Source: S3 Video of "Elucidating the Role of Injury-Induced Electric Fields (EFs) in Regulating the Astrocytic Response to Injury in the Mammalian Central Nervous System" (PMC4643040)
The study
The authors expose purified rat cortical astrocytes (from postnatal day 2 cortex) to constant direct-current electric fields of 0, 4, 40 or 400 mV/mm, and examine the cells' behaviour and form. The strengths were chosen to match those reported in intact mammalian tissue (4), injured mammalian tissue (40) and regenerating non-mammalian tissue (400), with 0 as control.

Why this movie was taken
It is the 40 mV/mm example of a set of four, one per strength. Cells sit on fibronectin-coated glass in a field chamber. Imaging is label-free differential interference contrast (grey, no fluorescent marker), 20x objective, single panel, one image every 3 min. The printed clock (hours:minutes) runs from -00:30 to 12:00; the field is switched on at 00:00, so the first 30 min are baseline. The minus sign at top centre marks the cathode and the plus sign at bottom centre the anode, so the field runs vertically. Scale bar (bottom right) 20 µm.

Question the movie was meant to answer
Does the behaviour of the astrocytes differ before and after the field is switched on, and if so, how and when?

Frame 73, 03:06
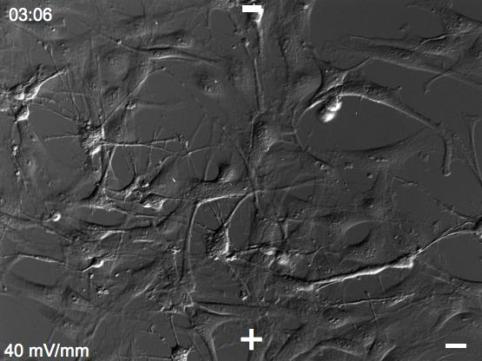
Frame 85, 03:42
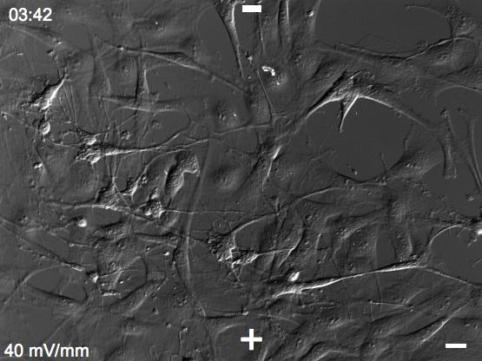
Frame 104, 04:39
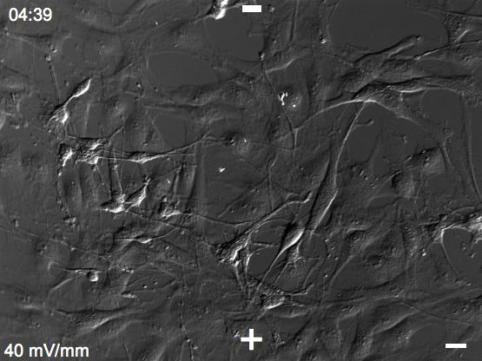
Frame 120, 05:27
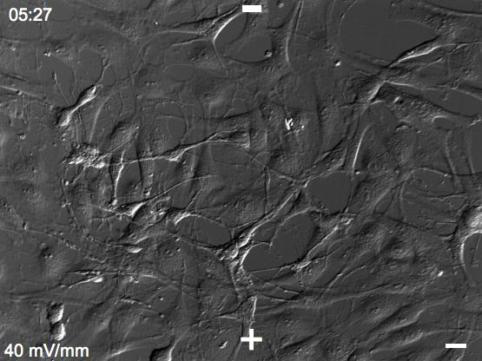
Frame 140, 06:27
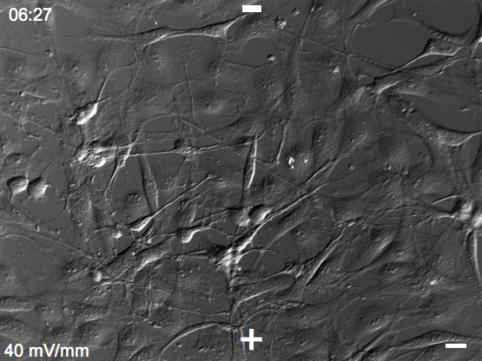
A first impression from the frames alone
One cell (or its granule load) runs anodeward in two fast bursts along the field axis, then parks as its granules ring a round body. Seen: a bright granule clump sits at the cathode edge until about 03:03. It then moves about 60 µm anodeward by 03:45, slows, moves about 45 µm more between 05:12 and 06:15, and nearly stops by 06:48-07:00. Its sideways shift is small by comparison. From about 08:24 the granules form a ring around what looks like a nucleus. Distances are rough estimates from the sheets and the scale bar. The first burst, roughly 80-90 µm/h, is far above the 6 µm/h network creep, so passive drift cannot explain it. Inference: the soma may translocate along a process or gap, or the cell may respond to the field after a delay of hours and stop as gaps close. A single cell cannot establish galvanotaxis, and the granules could partly be moved within a stationary long process.

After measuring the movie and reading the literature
One astrocyte runs anodeward in two bursts
In a 40 mV/mm field, one astrocyte marked by bright granules moved its whole body about 150 µm toward the positive side in two fast steps, but a neighbour moved nearly as fast at the same time and the paper already reports that this population drifts that way.

Two things come first. Whether the field steered this cell cannot be tested here: it is one cell, with no field reversal, and its earlier path is partly hidden by the cathode mark. And in this movie the commonest fast direction is rightward (19 of 39 tracks), not anodeward (14 of 39).

The run itself is real, and it is a cell, not just its granules. A thick spindle-shaped cell sits under the cathode mark with a thin process reaching anodeward. Between frames 72 and 85 it travels about 60 µm anodeward and 15 µm sideways, 95 µm/h on average and 125-135 µm/h at peak. As it flattens, a nucleus appears with the granules beside it and a thin tail behind. It slows to 11-24 µm/h, runs another 48 µm between frames 115 and 136, and nearly stops by frame 160. Nucleus and granules travel together from frame 80; before that the nucleus is not resolved. Nearby debris does not move anodeward and the image does not jump.

Three corrections: before about frame 76 the 'clump' is mostly a tall cell's bright flank; granules flank the nucleus from about frame 80, not first at 08:24; and the cell later backs up 7 µm and moves anodeward again.

The best reading is ordinary. Burst one looks like process extension followed by movement of the cell body, as in Schwann cells and neurons. In burst two the nucleus presses on a neighbour's Y-shaped process, which disappears between frames 119 and 120. That is one event, and acceleration had begun at frame 113, so release as a cause is untested and cannot be the sole trigger.

The direction agrees with the paper: at 40 mV/mm astrocytes move anodeward from about one hour to the end, some by over 100 µm. A neighbouring nucleus covers about 54 µm at 71 µm/h in the same period, so the speed is not unique. Distinct fast tracks toward anode versus cathode are 4/4, 4/5, 14/2 and 21/2 at 0, 4, 40 and 400 mV/mm. Two of the 14 are this cell; without them it is 12/2. Viewed one by one, many hits at 40 mV/mm are process edges and only 3-4 show nuclei, so this is indicative object counting from one field per strength.

Delayed response and gap closure were not shown. What remains new is one cell's step-like time course, which the paper's 15-minute tracking and averages leave out: a small addition of a known kind.

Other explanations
1. Granules moved inside a stationary cell: under 3%. Against: nucleus and granules travel together from f80.
2. Passive drift, flow or stage movement: under 3%. Against: nearby debris goes (250,57) to (276,54) in f86-156, with no anodeward movement, while the cell goes about 100 µm; whole-field shift is tiny. Too few other tracks to measure local flow (1-4).
3. Fast cell going anodeward by chance or along local layout, no role for the field: about 30%. For: fast runs exist at 0 and 4 mV/mm; most common fast direction in this movie is rightward; the clump earlier moved sideways; layout is one field. Against: anode/cathode asymmetry at 40 and 400 only and the paper's population data.
4. Response delayed by hours in this cell: about 5%. For: run starts near 3 h. Against: population moves anodeward within about 1 h; earlier path unclear.
5. Stopped because gaps closed: about 15%, not tested. Against: it runs within an already crowded layer and later moves again.
6. Daughter cell spreading after division: about 5%. For: tall and bright at the top edge, f58-64. Against: no cleavage visible in the field.

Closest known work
PMC4643040 (source, opened): same culture, same direction; reports population means and paths, no single-cell speed trace.
PMC3522601 (opened at passages): nearest for the movement. Cultured Schwann cells send out a long process, the nucleus moves over 100 µm to its new end, the rear retracts. Same mechanics as burst 1; different glia, no field.
PMC7490296 (opened at passages): review of saltatory neuronal migration, process extension then soma translocation. Same two-step form; neurons, no field.
PMC9376816 (abstract opening only): nuclei deform around slender obstacles, which there do not impede the nuclear trajectory; differs from a hold-up at a strand.
PMC4413998 (abstract opening only): galvanotaxis of neural precursors to the cathode; opposite polarity.
Left as new: only one astrocyte's stepwise time course in a field.

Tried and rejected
Granule transport alone: rejected. Drift or stage jump: rejected. Automatic search for fast runs: capped at 8 px per frame, so it misses the peak of burst 1 but recovers its end and burst 2. Repeated after merging near-duplicate tracks: distinct tracks 13, 16, 39, 63 at 0, 4, 40, 400; all anode and cathode hits viewed. At 0 mV/mm they are mostly granules, process edges or texture mislinks; at 4 some are rounded or blurred bodies; at 40 mostly edges; at 400 many are cell bodies. So the counts are object counts, not cell counts. Field start versus direction could not be tested within this movie: only 3 of 39 fast tracks start before the field. Local drift from linked spots: too few tracks. The 6 µm/h network creep was not remeasured.

